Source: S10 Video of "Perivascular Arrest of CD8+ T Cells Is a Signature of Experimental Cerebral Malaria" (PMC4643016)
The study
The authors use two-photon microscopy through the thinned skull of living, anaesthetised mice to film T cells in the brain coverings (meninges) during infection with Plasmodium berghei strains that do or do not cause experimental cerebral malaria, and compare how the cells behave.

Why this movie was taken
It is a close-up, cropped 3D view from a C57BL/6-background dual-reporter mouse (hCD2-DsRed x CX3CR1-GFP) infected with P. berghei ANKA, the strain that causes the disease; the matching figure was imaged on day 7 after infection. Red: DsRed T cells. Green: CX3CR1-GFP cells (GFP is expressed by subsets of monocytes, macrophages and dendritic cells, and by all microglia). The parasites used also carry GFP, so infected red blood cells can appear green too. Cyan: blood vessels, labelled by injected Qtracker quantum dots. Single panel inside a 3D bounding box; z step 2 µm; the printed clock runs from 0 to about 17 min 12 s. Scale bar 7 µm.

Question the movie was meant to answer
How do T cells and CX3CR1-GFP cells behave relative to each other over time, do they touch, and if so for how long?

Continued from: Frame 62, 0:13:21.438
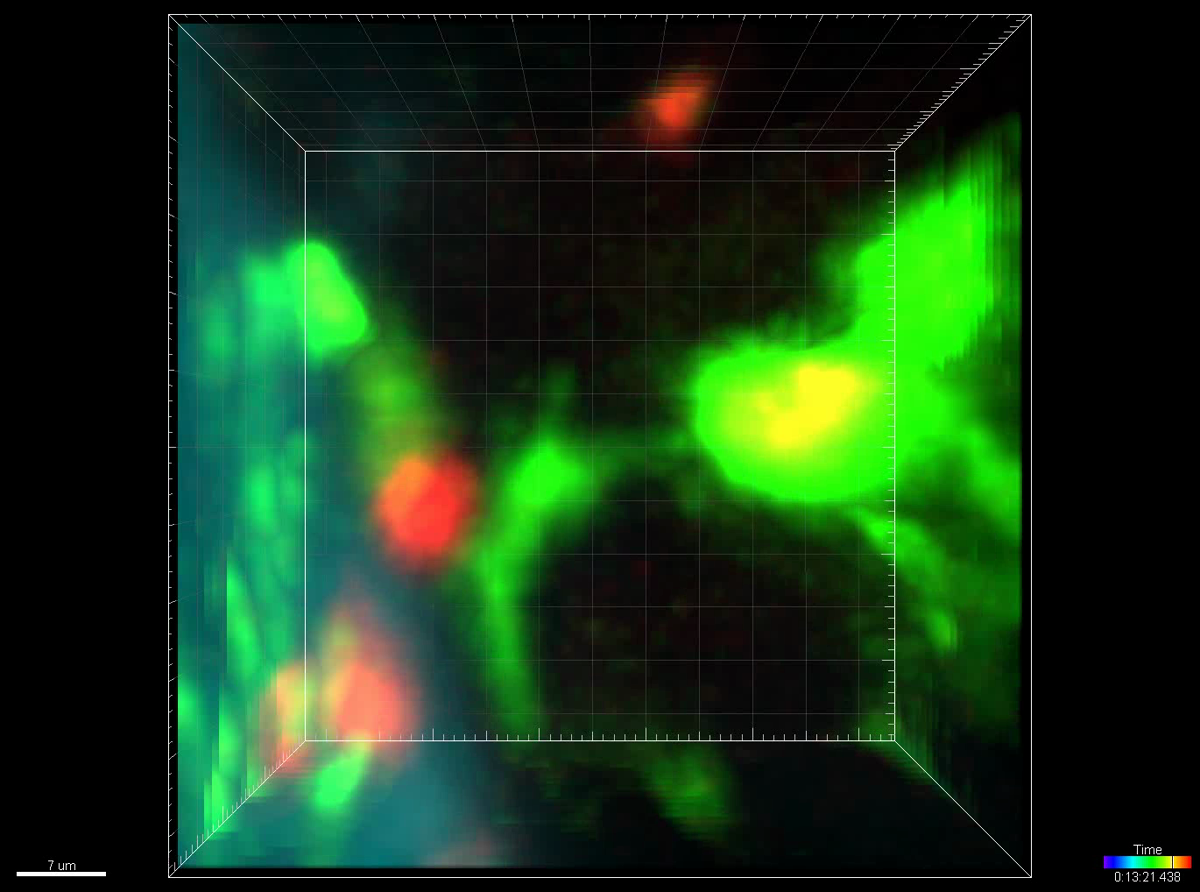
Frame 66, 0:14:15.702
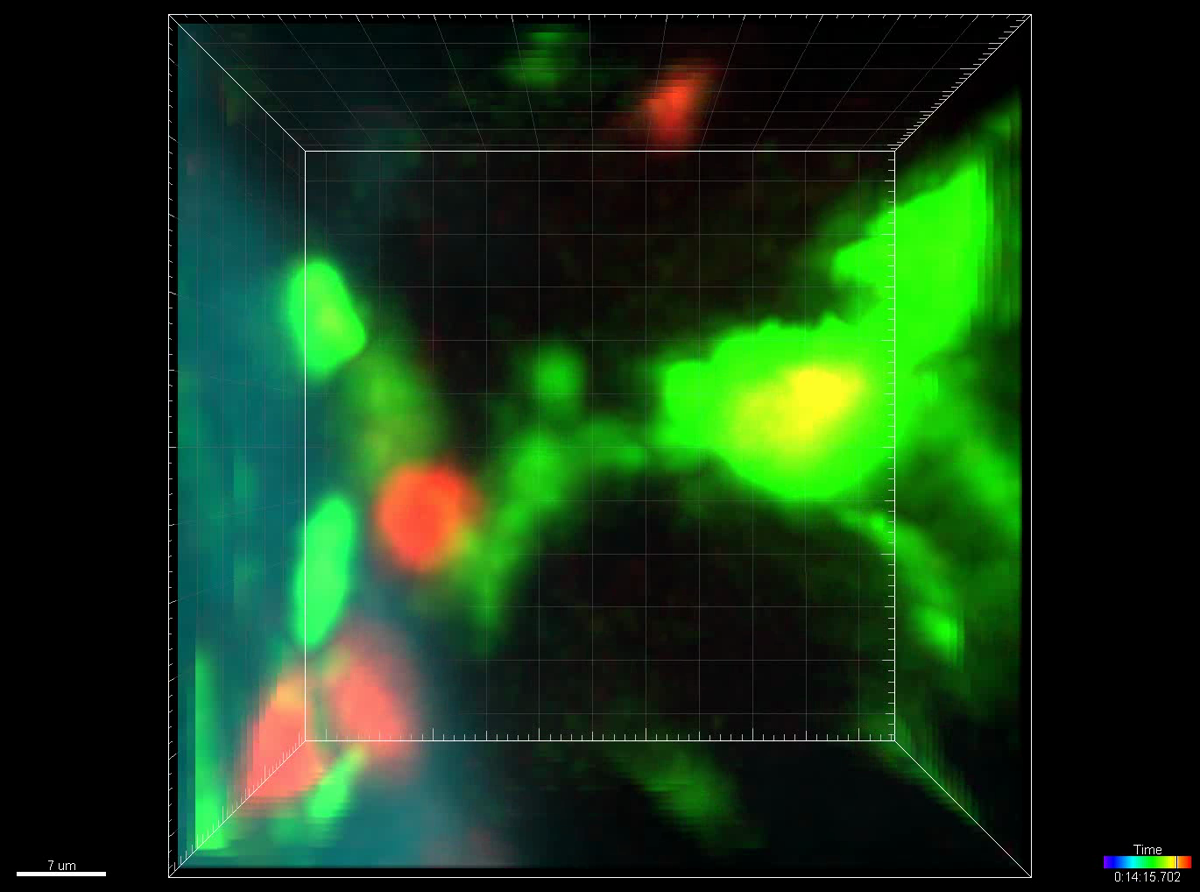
The arrested T cell's closest contact swings back to the myeloid arm. Marker overlap on the elongated GFP cell's side fades by 13:48, although the two still border each other, then returns on the arm-facing flank at 14:02-14:15. The T cell shares in this swing: it lengthens and slips nearly 2 µm away from the elongated cell by 14:02, then rounds and moves partly back, while the arm bends in. The switch is thus made by both cells, with some shared tissue shift, rather than by the arm alone, and by 14:15 overlap on the elongated cell's side is beginning to return.

As it makes this contact, the arm's process beyond the T cell shortens by 6-8 µm and its bend thins. Meanwhile the bridge to the branched cell thickens, the cell body pushes out a blunt protrusion, and the side branch becomes a bulb on a stalk now too thin to see. Cytoplasm is probably being drawn back and redistributed.

On the vessel, the paired T cells separate slightly as one slides a few microns. The small GFP body persists beside them, favouring adhesion, while the crowding of other GFP bodies eases.

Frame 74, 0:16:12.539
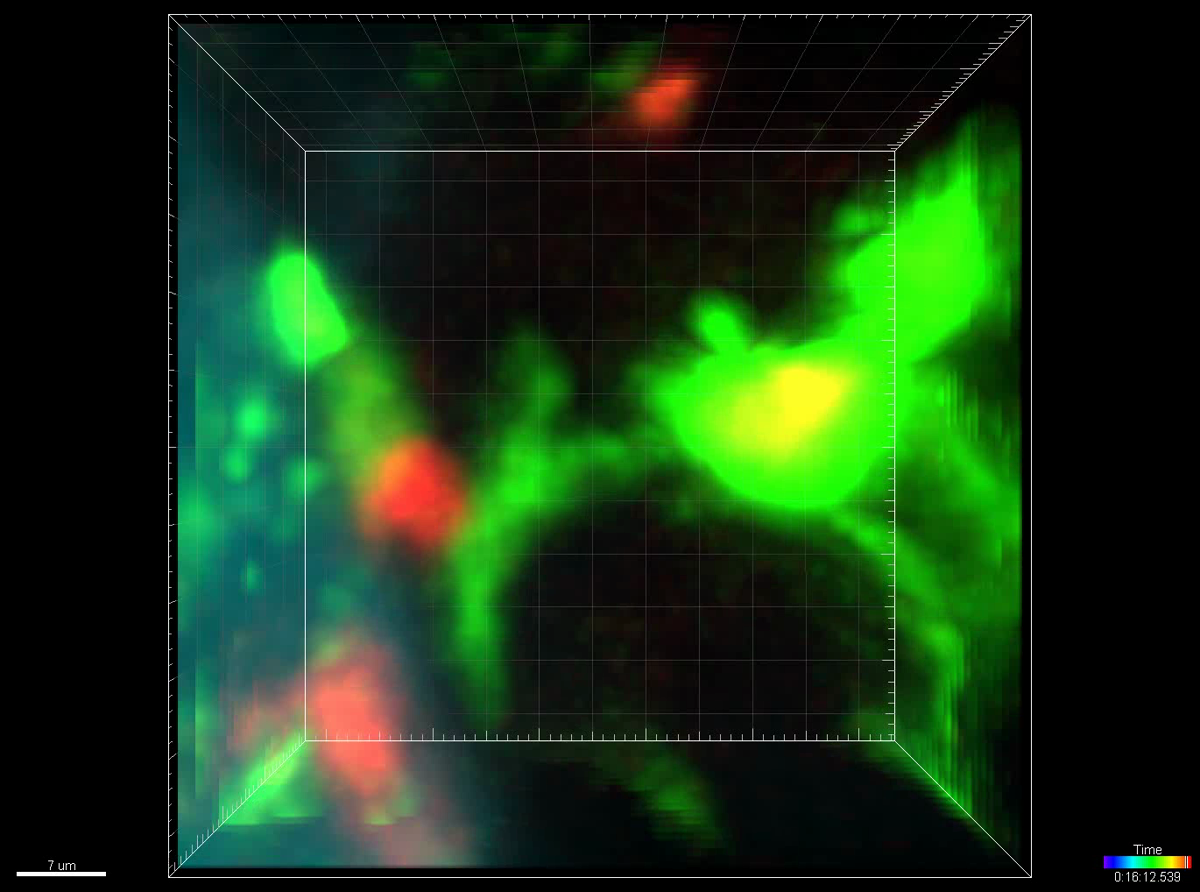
The arrested T cell now spans both partners, so simultaneous holding fits better than a swap back to the arm. From 14:56 it stretches sideways between them: marker overlap is strong on the flank facing the elongated GFP cell, while the other end abuts the arm or sits a hair's breadth from it. By 16:12 it is compact again and about 2 µm nearer the elongated cell. It deforms without leaving, as expected if adhesions restrain an active cortex.

The arm's process shortens into a thick, blunt end by 15:10, then extends roughly 9 µm by 16:12, mostly after 15:23. This fast re-extension again suggests cytoplasm refilling, or a tilt in depth. The side bulb rejoins as a continuous branch, confirming its origin, and the cell body raises a new knobbed finger.

On the vessel, one of the paired T cells dims at 15:10, brightens again at 15:23-15:37 and then fades through 16:12, so it is moving in and out of the imaged depth rather than leaving abruptly; the other stays. A third T cell comes into view along the wall from 14:56 and is itself dimming by 16:12. The small GFP body beside the pair has not moved off, unlike its neighbours, so it is probably adherent. Clusters of 2-3 µm GFP bodies appear in the vessel from 15:51, possibly parasites in red cells.

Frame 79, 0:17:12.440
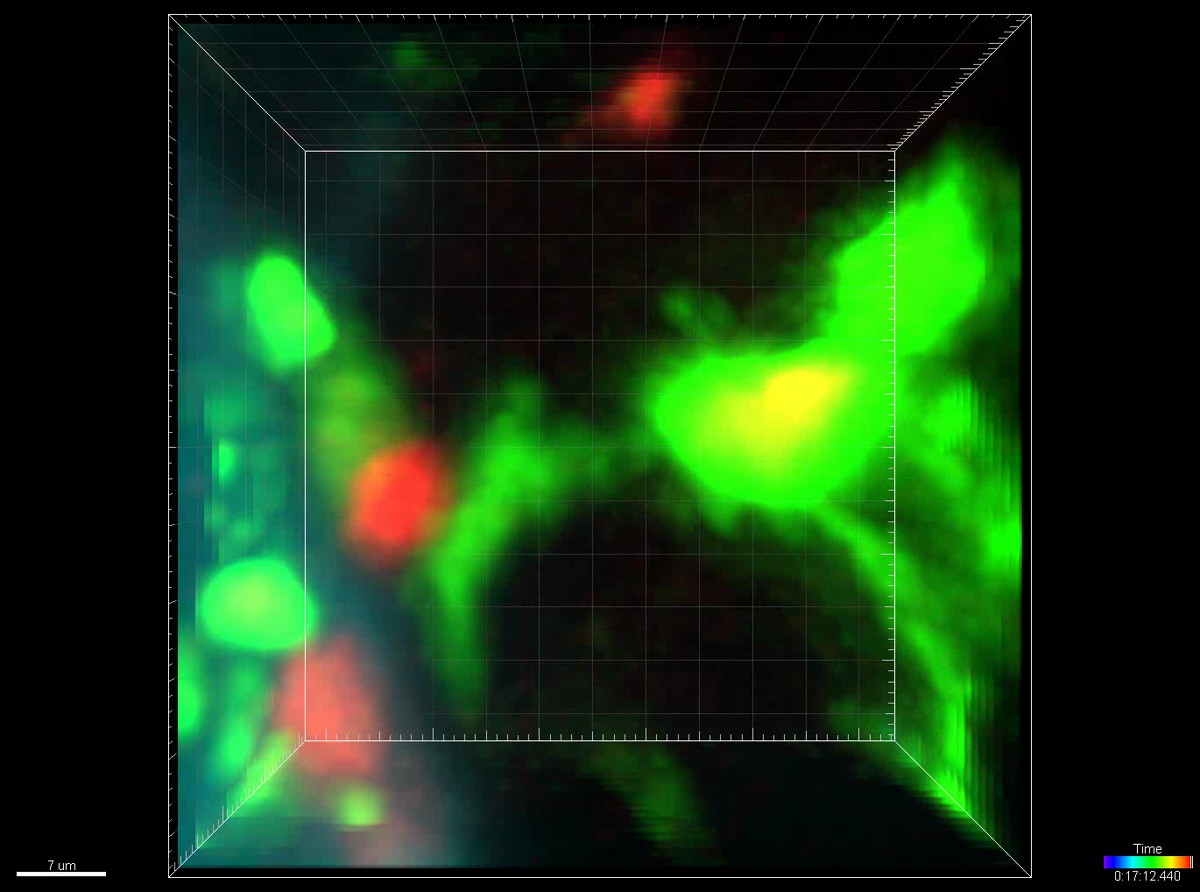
The arrested T cell ends the movie still lodged between its two CX3CR1-GFP partners, so the encounter spans at least 17 minutes and its full length is unknown. It stays round, keeps marker overlap with the elongated cell and borders or touches the arm. Its last shift of 1-1.5 µm is shared by the vessel edge, the round GFP cell and even the distant T cell, so the tissue moved. Tissue shift cannot explain its earlier creep toward the elongated cell, however, because the distant T cell and the branched cell body moved less than about 1 µm during that time. Such arrest would suit antigen recognition, but adhesion alone could also hold it.

The myeloid cell keeps remodelling: its knobbed finger mostly retracts by 16:31 and the bridge to the arm dims, while the process beyond the T cell persists. Probing thus continues without dislodging the T cell.

In the vessel, a GFP cell roughly 10-13 µm long appears at 16:31 and is gone by 16:45; another, nearer 9 µm, appears at 17:12. They are probably circulating leukocytes, too large for infected red cells. GFP overlapping the vessel-associated T cell at 16:58 has also cleared by 17:12, consistent with brief passage.

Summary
In infected meninges, CX3CR1-GFP myeloid cells survey with motile processes, and T cells crawl until adhesion or antigen recognition stops them. Here one DsRed T cell beside the vessel stayed between two GFP partners for all 17 min 12 s: an elongated cell, and an arm that appears to belong to a large branched cell. Its net shift was about 7-8 µm. The sideways part, about 6 µm, was shared by the elongated and round GFP cells and the vessel edge; the rest was its own slow creep along the wall, which brought it 4-5 µm closer to the round GFP cell by 11:32 and over part of the elongated cell. It stretched and rounded repeatedly, showing an active cortex without escape.

The branched cell stayed anchored while its arm loosened (6:20, widest 7:28), re-touched (7:55-9:17), separated (9:31), probed (10:25-10:52, 12:13-12:26) and returned (14:02-14:29). The T cell then stretched between both partners (from 14:56) and ended lodged there. Another T cell crawled along the vessel at 2-5 µm a minute, overlapped the round GFP cell for about four minutes, moved on and slowed beside a neighbour. Most GFP bodies in the vessel came and went, but one small body stayed beside that pair from about 11:18.

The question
Partly answered. One T cell remained beside two CX3CR1-GFP partners throughout, for at least 17 minutes, with start and end unseen, but neither contact was unbroken. With the arm it lasted about six minutes at first, then came as repeated shorter touches. With the elongated cell a narrow gap showed from 2:43 to 4:05; after that they stayed apposed, although overlap dipped around 7:15-7:42 and 13:48-14:02. Frames at 0:00, 4:05, 6:20, 7:28, 9:17, 14:15 and 17:12 show this. The crawling T cell met the round GFP cell for minutes, not longer. Touch itself is uncertain, because 2 µm z steps and depth blur can mimic it and the elongated cell has its own signal in the DsRed channel. Antigen recognition is not reported. One arrested cell cannot show what is typical, but in the companion wide-field movies about 56% of the DsRed-covered area was still covered after 1.8 min with this strain, against about 17% with the non-cerebral-malaria strain NK65, so lingering seems commoner here (one movie each).

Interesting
1. Arrest may not need a lasting GFP-positive partner. Another T cell, away from the vessel, also stayed nearly still. A GFP body abutted it at 0:00 but not afterwards for most of the movie; this cell lies at the edge of the imaged block, so a partner beyond it could be missed. For the cell at the wall, endothelium is a candidate: in the same infection, parasite-specific CD8 T cells arrest on brain vessels in a peptide-MHC-dependent way (PMC5131904). Fairly sure of the stillness, unsure of the cause. Test: label endothelium and other antigen-presenting cells, or block MHC class I and, separately, integrins.

2. The contacting arm kept regrowing while its sister arm, after reaching to about 2 µm from the other T cell by 3:24, withdrew steadily from about 5:00 to 10:38. T-cell contact might locally stabilise or attract processes. Tentative, since depth tilt could contribute. Test: finer z sampling with a membrane marker, comparing arms near cognate and non-cognate T cells.

3. The arrested T cell crept toward the elongated GFP cell at well under 1 µm a minute, and that cell contained a spot of DsRed-channel signal from the start. It might be a perivascular macrophage that attracts T cells or has taken up T-cell material; autofluorescence is the simpler reading. Sure of the creep and the signal, unsure of their meaning. Test: macrophage markers with spectral imaging, and the same view in mice without DsRed.

